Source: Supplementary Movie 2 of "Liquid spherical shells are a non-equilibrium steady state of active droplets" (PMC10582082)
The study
A cell-free, synthetic system. A carbodiimide fuel (DIC) converts a precursor peptide, Ac-F(RG)3D-OH, into a short-lived, positively charged product that binds the polyanion polystyrene sulfonate (pSS) and phase separates into liquid coacervate droplets. Hydrolysis turns the product back into precursor. The authors study how such chemically fueled droplets behave.

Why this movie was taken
It is the lower-fuel batch experiment, to compare with a similar one given 20 mM DIC. A solution of 22 mM precursor and pSS (5 mM in the movie description; the main text gives 12 mM for batch fueling) in 200 mM MES buffer, pH 5.3, received one dose of 10 mM DIC and no more. Confocal time-lapse in a PVA-coated chamber. Orange on black is the dye sulforhodamine B (0.1 µM), which marks droplet material. Single panel; the printed clock runs from 2 to 5 min; the exact frame interval is not stated. Scale bar 20 µm.

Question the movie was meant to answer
After a single, lower dose of fuel, how do the number, size, shape and internal appearance of the droplets change over time?

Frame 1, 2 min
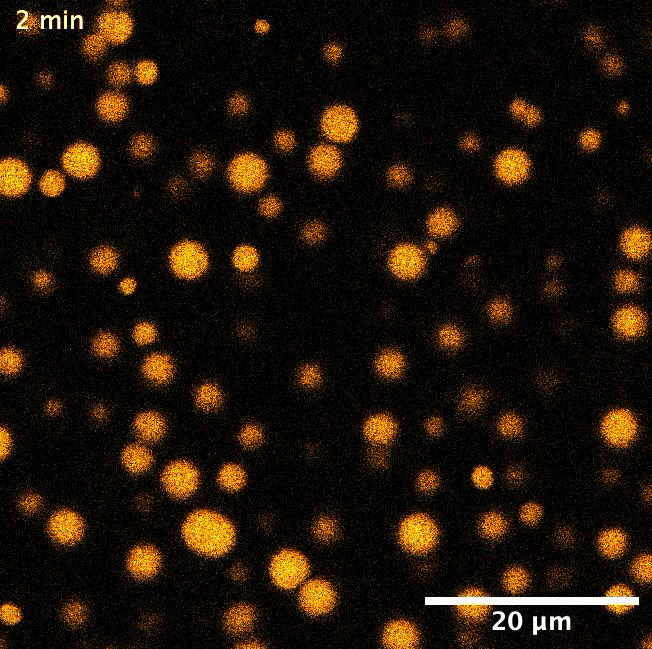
This is a dissipative, cell-free droplet system, in which condensation lasts only as long as fuel chemistry outpaces hydrolysis. The precursor peptide carries three arginines, but its C-terminal aspartate offsets much of that charge, leaving about +1, so it should bind pSS weakly. The carbodiimide activates the aspartate; with the related fuel EDC, this same peptide closes its two carboxylates into an anhydride with a charge of +3 (PMC9400878). The product, with those negative charges masked, bridges the polyanion strongly enough for both to separate into a coacervate. Water then reopens the product and restores the precursor. With a single 10 mM dose, activation must eventually fall behind deactivation, and the experiment asks how the droplets behave as their binding partner runs out.

At 2 min the product is evidently abundant enough to sustain many droplets, roughly 1.5 to 5 µm across, which concentrate sulforhodamine B strongly over a dark surrounding phase. Their round outlines indicate liquid material shaped by surface tension. The largest is slightly oval, probably still relaxing after a fusion, and several neighbours touch or overlap without visibly merging, perhaps because they lie at different depths. Dim, blurred droplets are probably out of focus rather than poorer in dye. Interiors look uniform apart from detector noise, with no vacuoles or shells. One frame cannot tell whether the droplets are still growing or already losing material.

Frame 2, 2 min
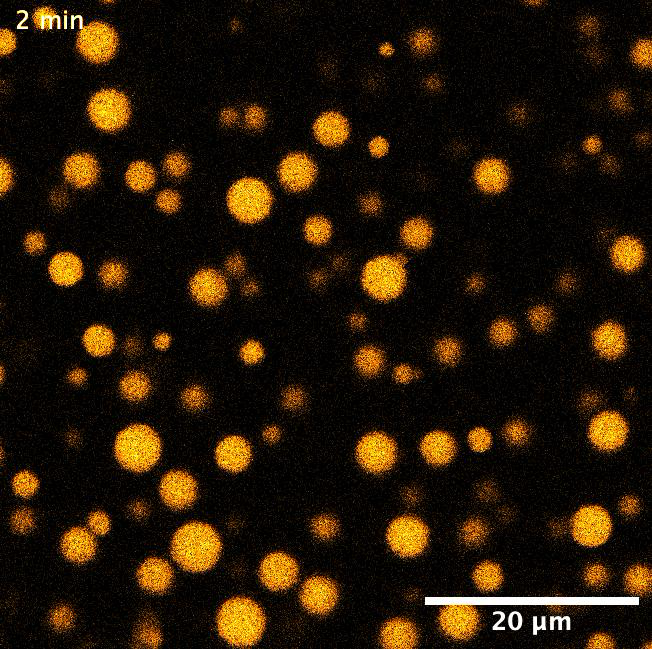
Droplet material is still coarsening as a liquid, with no sign yet that falling fuel is dissolving it. The oval droplet noted earlier probably corresponds to the round one now lying near its former position, about 4.7 µm across. Its cross-section has stayed nearly the same in area, as expected if surface tension rounded off a recent fusion.

Several droplets now reach 4.3 to 4.7 µm, where most large ones were nearer 4 µm. One stands where two smaller neighbours touched, so they may have coalesced, although no merger is caught. Continued product uptake could add to growth, but settling into focus would also widen the sections, so net growth is not proven. Contact does not always lead to fusion: one apparently touching pair has drifted apart, supporting the idea that some contacts were overlaps in depth. Sulforhodamine B remains strongly concentrated and evenly spread, without vacuoles, suggesting that enough product remains to bind pSS throughout each droplet.

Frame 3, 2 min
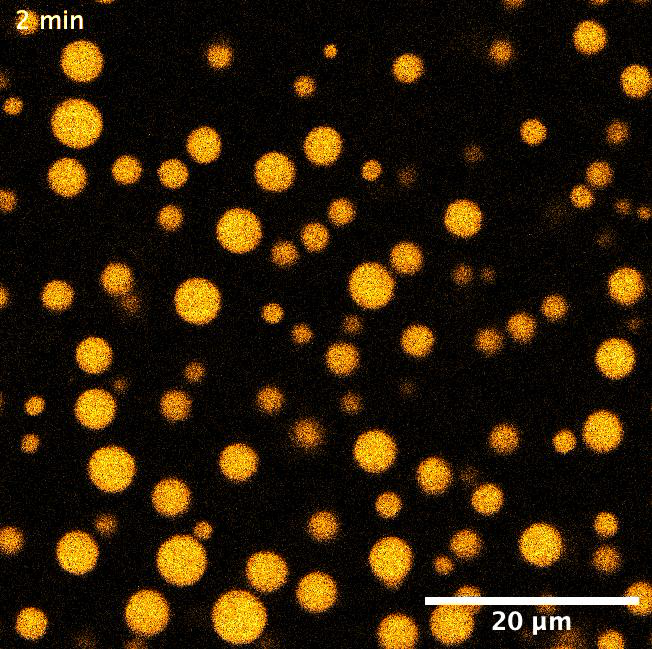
The droplets are still liquid and slowly coarsening, but steady product uptake no longer seems to drive much growth. Several large droplets that can be matched with fair confidence keep nearly the same cross-section, about 4.2 to 4.7 µm, so material gained and lost by the condensed phase may be close to balance over this interval. That weakens the earlier suggestion of continued uptake.

Other droplets look wider, including one that goes from about 3.6 to 4.3 µm. Many previously dim, blurred droplets are now sharp and bright, so the dense coacervate is probably settling into the focal plane, which would widen sections without adding product. The largest section, now about 5 µm, could also reflect an unseen merger.

One large droplet has become pear-shaped, with a blunt point on one side. It is probably absorbing a small neighbour, although overlap in depth could look similar. Sulforhodamine B still fills the droplets evenly, without vacuoles, so fuel decline has no visible effect yet.

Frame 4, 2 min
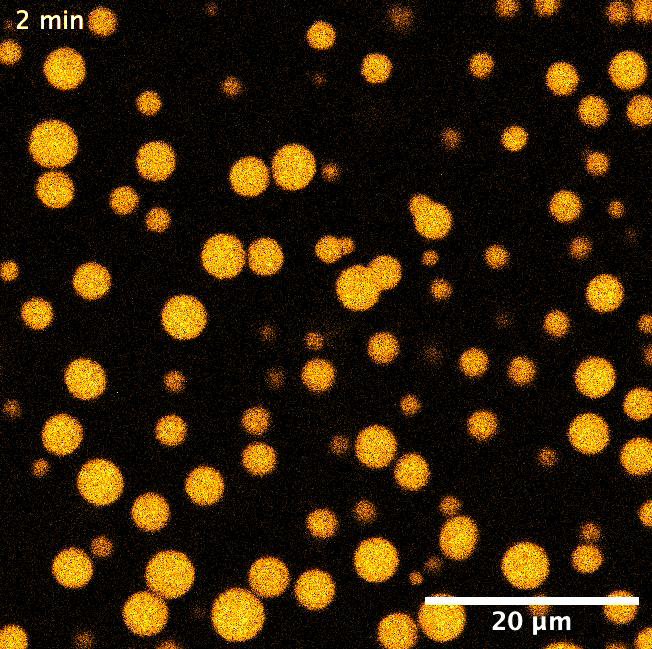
Coalescence now appears to be the main way these droplets coarsen. The pear-shaped droplet has become nearly round, about 4.1 µm across, supporting the earlier idea that it was absorbing a neighbour. An oval droplet of roughly 3.6 by 4.2 µm lies where two 3 µm droplets seem to have gone missing, and its estimated volume matches their sum, so it is probably their half-relaxed product. Another droplet carries a rounded lobe joined by a broad neck, as in a fusion that surface tension has not yet smoothed. A large pair has moved closer until their outlines overlap, but the clear notches between them could mean either early fusion or overlap in depth.

Large droplets without a close partner keep nearly the same section, so net product uptake or loss remains small. Sulforhodamine B still fills droplets evenly, without vacuoles. Falling fuel has therefore not visibly dissolved the coacervate or stopped it flowing.

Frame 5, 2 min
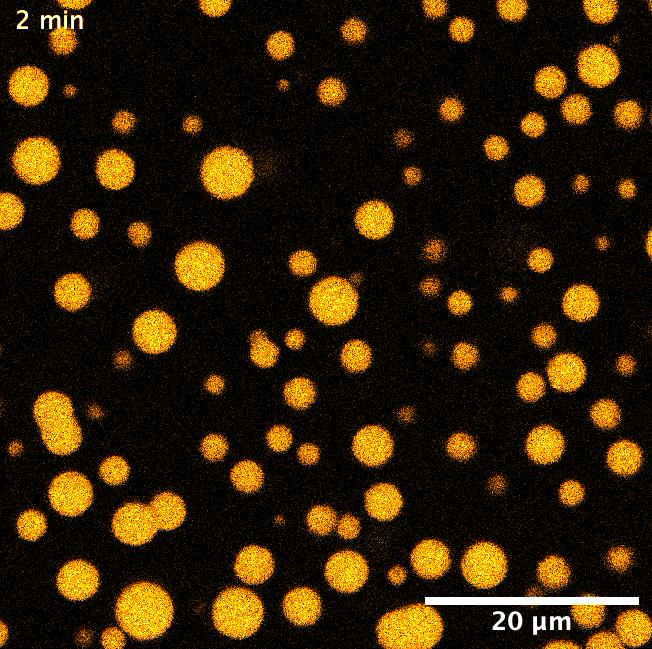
Coalescence has become widespread, and the droplets conserve their material as they merge. Three close or overlapping pairs near the centre and upper left, and a fourth near the lower edge, each give way to one round droplet. The separated pair of about 3.7 and 4.1 µm, for example, becomes a 4.9 µm droplet, matching their combined volume, and the largest product is about 5.3 µm. The notched pair left open earlier was therefore probably fusing rather than overlapping in depth.

Two large droplets at the left are now joined in a peanut shape without a sharp neck, consistent with fluid being pulled together by surface tension. One touching pair has instead come apart, so contact alone does not ensure fusion.

Solitary droplets that can be matched keep nearly the same section. Each merger removes a droplet, yet the number in the plane does not fall (roughly 85 to 90), so droplets drifting or settling into view must replace those that fuse. The even sulforhodamine B and absence of vacuoles suggest that enough product still holds pSS in the coacervate, although this dye does not measure product directly.

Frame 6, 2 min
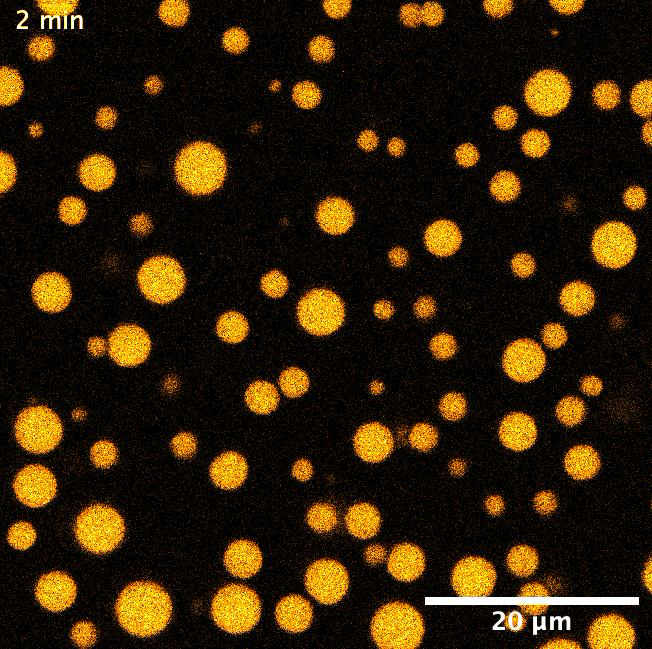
Coalescence is running to completion, and each joined shape left over from before now has a round droplet near its old position. The peanut-shaped pair has become one droplet about 4.5 µm across, and the notched pair below it, roughly 4.1 and 3.4 µm, has become one of about 4.6 µm, as volume conservation predicts. The small lobed droplet and the large oval near the lower edge probably rounded up as well. Surface tension therefore still overcomes viscosity within one sampling interval. Two further pairs at the right have probably fused, since a larger droplet of matching volume now lies near where each stood.

Solitary droplets keep nearly the same section, including the largest at about 5.2 µm, so net dissolution remains undetectable. Sulforhodamine B stays evenly distributed, without vacuoles. Fuel may already be falling, but enough product probably remains bound to pSS to keep the coacervate intact and fluid.

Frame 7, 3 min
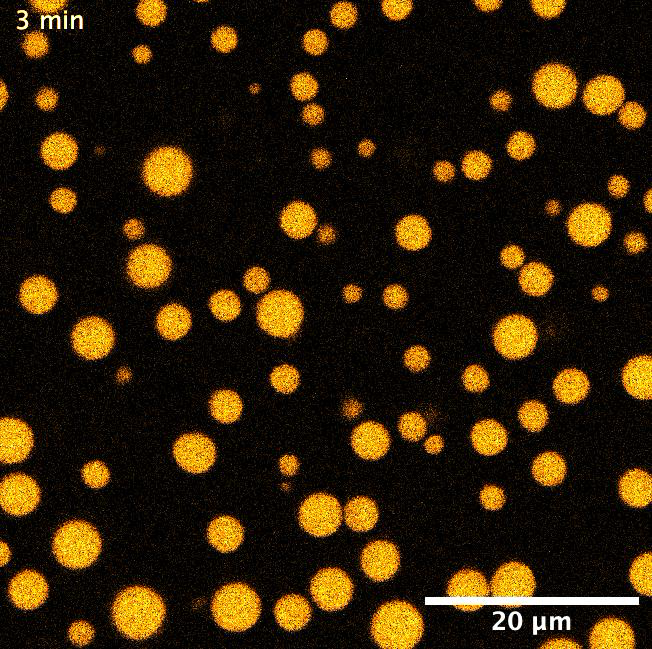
Coalescence still coarsens the droplets, but net loss of condensed material may be starting. A droplet of about 3.6 µm and a nearby one of 2.4 µm give way to a single droplet of about 3.9 µm, as volume conservation predicts. Another large droplet has lost the small neighbour touching it, and probably absorbed it. Yet a close pair of about 3.2 and 2.9 µm has drifted well apart unmerged, so Brownian or convective motion can separate droplets before the film between them drains.

Many matched solitary droplets are slightly narrower, for example about 4.9 to 4.6 µm and 4.5 to 4.2 µm, while others hardly change. If real, this could mean that hydrolysis is beginning to outpace activation, leaving less product to hold pSS; a small focal shift could look similar. Outlines stay round and sulforhodamine B evenly spread, without vacuoles, so any loss is too mild to disturb the interiors.

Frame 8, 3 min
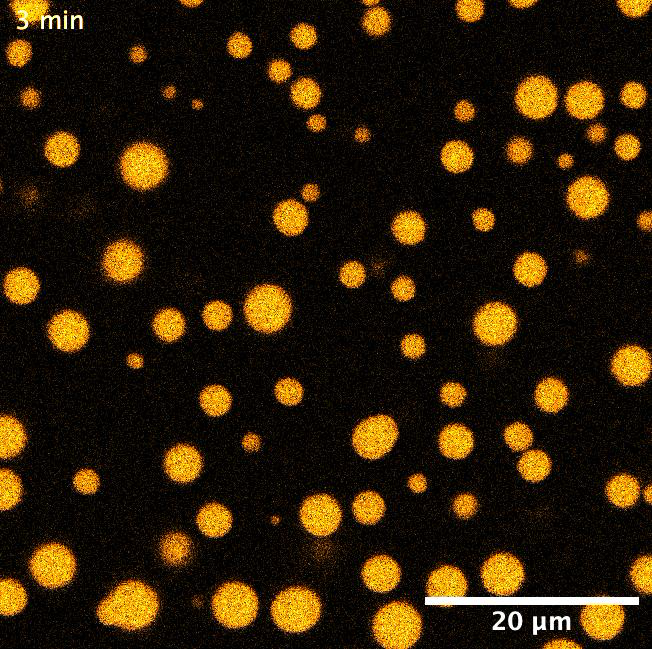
Net loss of condensed material now looks more likely, while coalescence continues. Nearly every solitary droplet that can be matched is about 2 to 7% narrower, for example about 4.6 to 4.4 µm and 4.1 to 3.8 µm. Because this repeats the previous narrowing, it strengthens the idea that hydrolysis is outpacing activation as DIC runs low, leaving less product to hold pSS. A focal shift remains possible.

Droplets of about 4.0 and 3.5 µm give way to one of 4.6 µm, slightly below their combined volume, as expected if merging and loss overlap. An oval of roughly 4.5 by 3.9 µm lies where two neighbours stood, and a large droplet near the lower edge now carries a lobe, probably a smaller neighbour being absorbed. Surface tension therefore still drives flow. Several close pairs have separated intact, so the film between them can resist draining. Interiors remain uniform, without vacuoles, consistent with gradual shrinkage.

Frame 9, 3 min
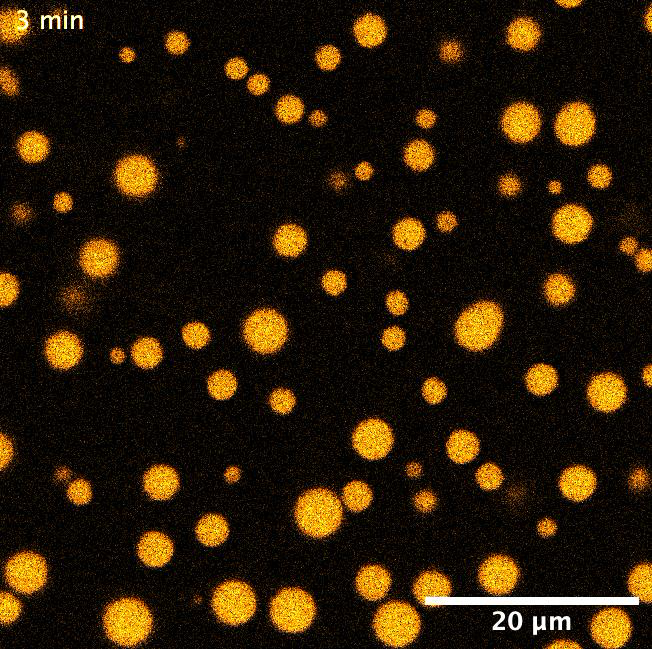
Hydrolysis is probably now outpacing activation, since droplets lose material for a third interval in a row while still merging. Nearly all solitary droplets that can be matched have narrowed again by about 3 to 9%, for example 4.4 to 4.0 µm and 4.5 to 4.2 µm. Because most outlines stay crisp, a simple focal shift becomes less likely.

The coacervate nonetheless remains fluid. The lobed droplet near the lower edge has become one round droplet of about 4.7 µm, and the earlier oval has rounded to about 3.9 µm. A new oval, roughly 4.9 by 4.1 µm, lies where droplets of about 4.1 and 3.1 µm stood, so it is probably their fusion caught before full relaxation. Another droplet has grown from about 3.9 to 4.5 µm against the general trend, probably by absorbing the out-of-focus droplet beside it.

Sulforhodamine B stays evenly spread, without vacuoles, so product loss has not yet opened dilute pockets inside.

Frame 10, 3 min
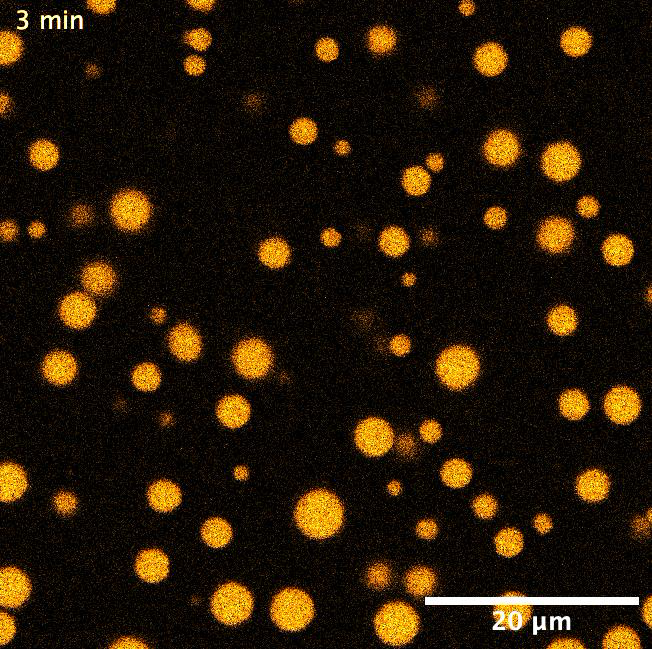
Net dissolution continues alongside fusion, as expected if hydrolysis now removes product faster than the dwindling DIC replaces it. Most solitary droplets that can be matched have narrowed for a fourth interval, typically by 0.2 µm. Large ones go from about 4.1 to 3.9 µm and medium ones from 3.1 to 2.9 µm. Larger droplets lose slightly more width, and small and large ones alike lose about 7 to 8% of their diameter. That argues against loss limited by diffusion away from each droplet, which would thin small ones fastest, though the differences are near the measurement limit.

The coacervate still flows. The oval noted earlier has become round, about 4.1 µm across, somewhat below its estimated starting volume. A 4.5 µm droplet has probably absorbed its 2.8 µm neighbour, which is gone, yet it reaches only about 4.6 µm, again less than their sum. A new oval near the left-centre is probably another fusion relaxing.

A few droplets blur as they drift out of focus, so their apparent shrinkage is unreliable. Sulforhodamine B remains evenly distributed inside, without vacuoles, while the surrounding solution has brightened slightly, consistent with shrinking droplets releasing dye.

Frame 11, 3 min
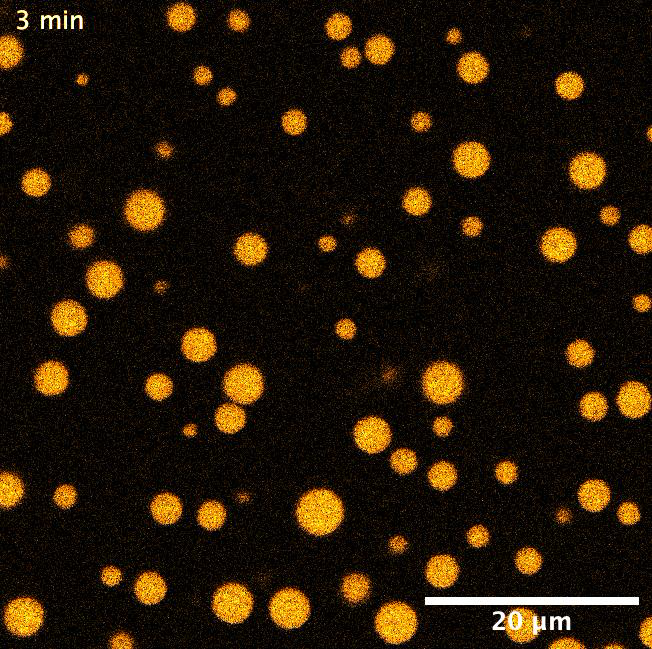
Dissolution now outweighs coalescence, with little clear new fusion and material loss for a fifth interval. Most matched solitary droplets narrow by about 0.1 to 0.3 µm. The largest goes from about 4.6 to 4.4 µm, medium ones from 2.9 to 2.6 µm and small ones from 2.2 to 1.9 µm, while some hardly change. Small droplets thus appear to lose the larger fraction of their volume, but several large ones sharpen into focus at the same time, which would hide part of their loss. This interval therefore cannot separate exit across the surface from loss throughout the interior. Hydrolysis is probably still outpacing activation. With EDC as fuel, droplets of this same peptide and pSS lose volume at a fractional rate that is independent of their size and matches product hydrolysis (PMC9400878).

The left-centre oval has become round, about 3.2 µm across, so the coacervate still relaxes as a liquid. One droplet has probably absorbed its small neighbour without net growth, as expected if dissolution offsets the gain. A touching pair at the left has separated intact, while another pair has newly met. Sulforhodamine B remains evenly spread without vacuoles, consistent with product loss slow enough for droplets to shrink without opening inside.

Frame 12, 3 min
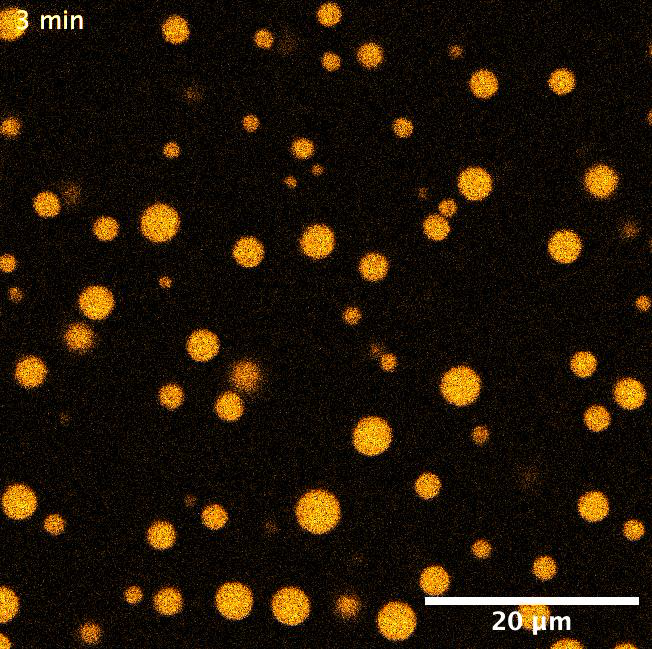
Dissolution remains dominant, probably because hydrolysis still removes product faster than the remaining DIC replaces it. Most matched droplets in focus narrow for a sixth interval, again by about 0.1 to 0.3 µm: the largest goes from about 4.4 to 4.2 µm, others from 3.3 to 3.0 µm and 2.1 to 1.8 µm. Smaller droplets lose about 10% of their diameter and larger ones about 8%, too small a difference to say whether material leaves across the surface or throughout the interior.

One droplet defies the trend, widening from about 3.5 to 3.6 µm as its 2.6 µm neighbour disappears. It has probably absorbed that neighbour, while dissolution kept it below their combined volume of about 3.9 µm. Fusion therefore still seems possible, although no intermediate is caught.

Two large droplets at the left blur as they leave the focal plane, and a sharp 3.2 µm droplet appears in the centre without a matching predecessor. Drift in depth therefore still exchanges droplets, so missing small ones need not have dissolved. Sulforhodamine B stays evenly spread in sharp droplets, without vacuoles, consistent with shrinkage that leaves the interior continuous.

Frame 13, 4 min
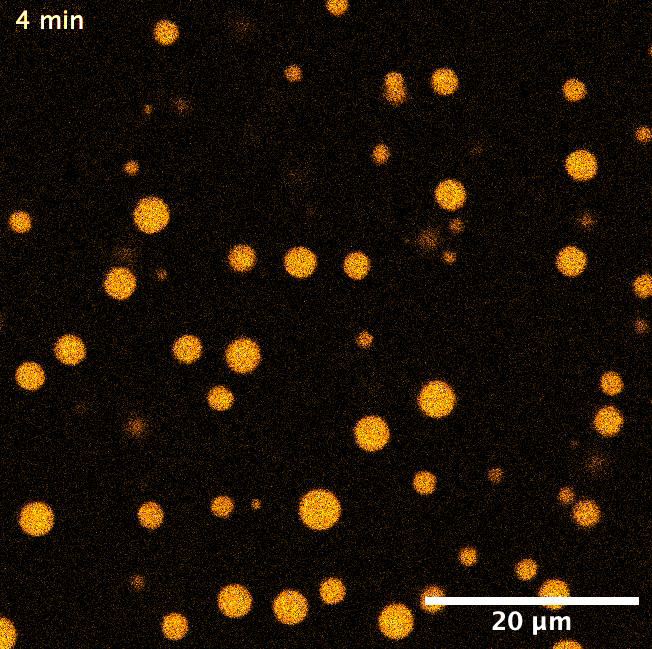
Droplets keep dissolving, probably because spent DIC is no longer replacing the product lost to hydrolysis. Most matched sharp droplets narrow again by about 0.2 to 0.4 µm: the largest goes from about 4.2 to 3.9 µm, others from 3.6 to 3.3 and 2.8 to 2.5 µm. Smaller droplets lose about 12% of their diameter and larger ones about 10%. Small ones are therefore not thinned much faster, as diffusion away from each droplet would do, but exit across the surface and loss throughout the interior both remain possible.

Droplets in the plane are also clearly fewer, especially small ones. Total dissolution of some is plausible, since small droplets have least material to lose, but a medium droplet vanished with two tiny neighbours, so drift in depth contributes. The two large droplets that had blurred at the left are now sharp again.

One 3.2 µm droplet near the lower left resists shrinkage as its 2 µm neighbour disappears, probably by fusion. An elongated droplet near the top may be another fusion or an overlap in depth. Sulforhodamine B still fills the droplets evenly, without vacuoles, so they shrink as continuous liquid.

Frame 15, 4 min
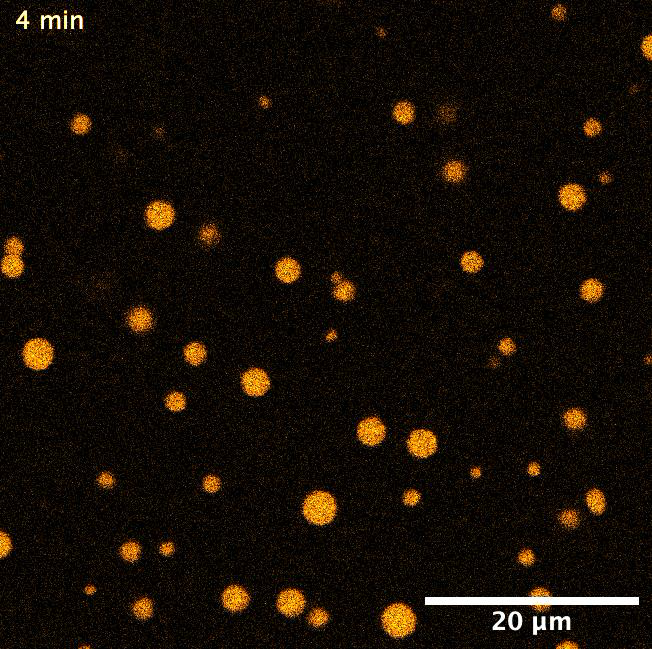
Dissolution has cut deeply into the condensed phase, probably because hydrolysis now runs almost unopposed and too little product remains to hold pSS. Matched sharp droplets lose about 0.5 to 0.7 µm in diameter: the largest goes from about 3.9 to 3.2 µm, others from 3.4 to 2.8 and 2.2 to 1.7 µm. Even the largest has thus lost nearly half its estimated volume. Smaller and larger droplets alike lose about a fifth of their diameter, so the loss is at least as compatible with product being destroyed throughout each droplet as with exit limited by its surface.

The remaining coacervate still fuses. The two left-hand droplets, about 3.0 and 2.8 µm, meet and give way to one round 3.0 µm droplet, less than their original sum. Near the lower edge, a 3.3 µm droplet shrinks and then regains that size as its neighbour disappears, probably by absorbing it. Another pair touches but separates intact.

Fewer droplets remain in the plane, through fusion, drift and perhaps complete dissolution. Sulforhodamine B stays even, without vacuoles, so the shrinking droplets remain continuous liquid.

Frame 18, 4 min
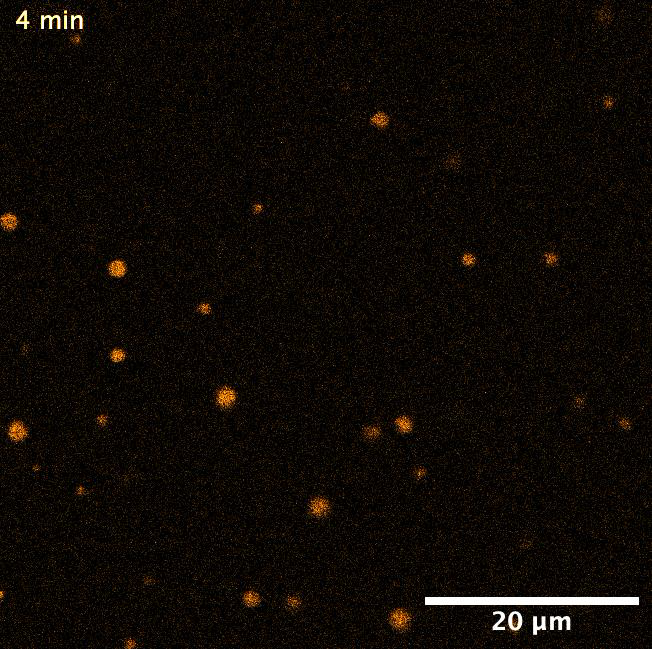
Dissolution is now stripping the condensed phase toward extinction, probably because DIC is nearly spent and hydrolysis is removing the product that holds pSS. The two largest droplets shrink steadily from about 3.1 to 1.6 or 1.7 µm, losing roughly 85% of their estimated volume, while others go from 2.6 to about 1.5 µm. Losses of roughly 1.0 to 1.5 µm in diameter no longer look the same for every droplet: the largest lose among the most, and each droplet gives up about 40 to 55% of its diameter, closer to loss in proportion to size. Roughly half the droplets have left the plane, mostly smaller ones, as expected if they dissolve first, although drift contributes.

Sulforhodamine B also looks dimmer in the survivors. They may be releasing dye as the coacervate weakens, but droplets this small also fill less of the optical section.

The touching left-hand pair gives way to one smaller-than-summed round droplet, probably a fusion, so the coacervate still flows. Survivors show no vacuoles, although their smallest interiors are hard to resolve.

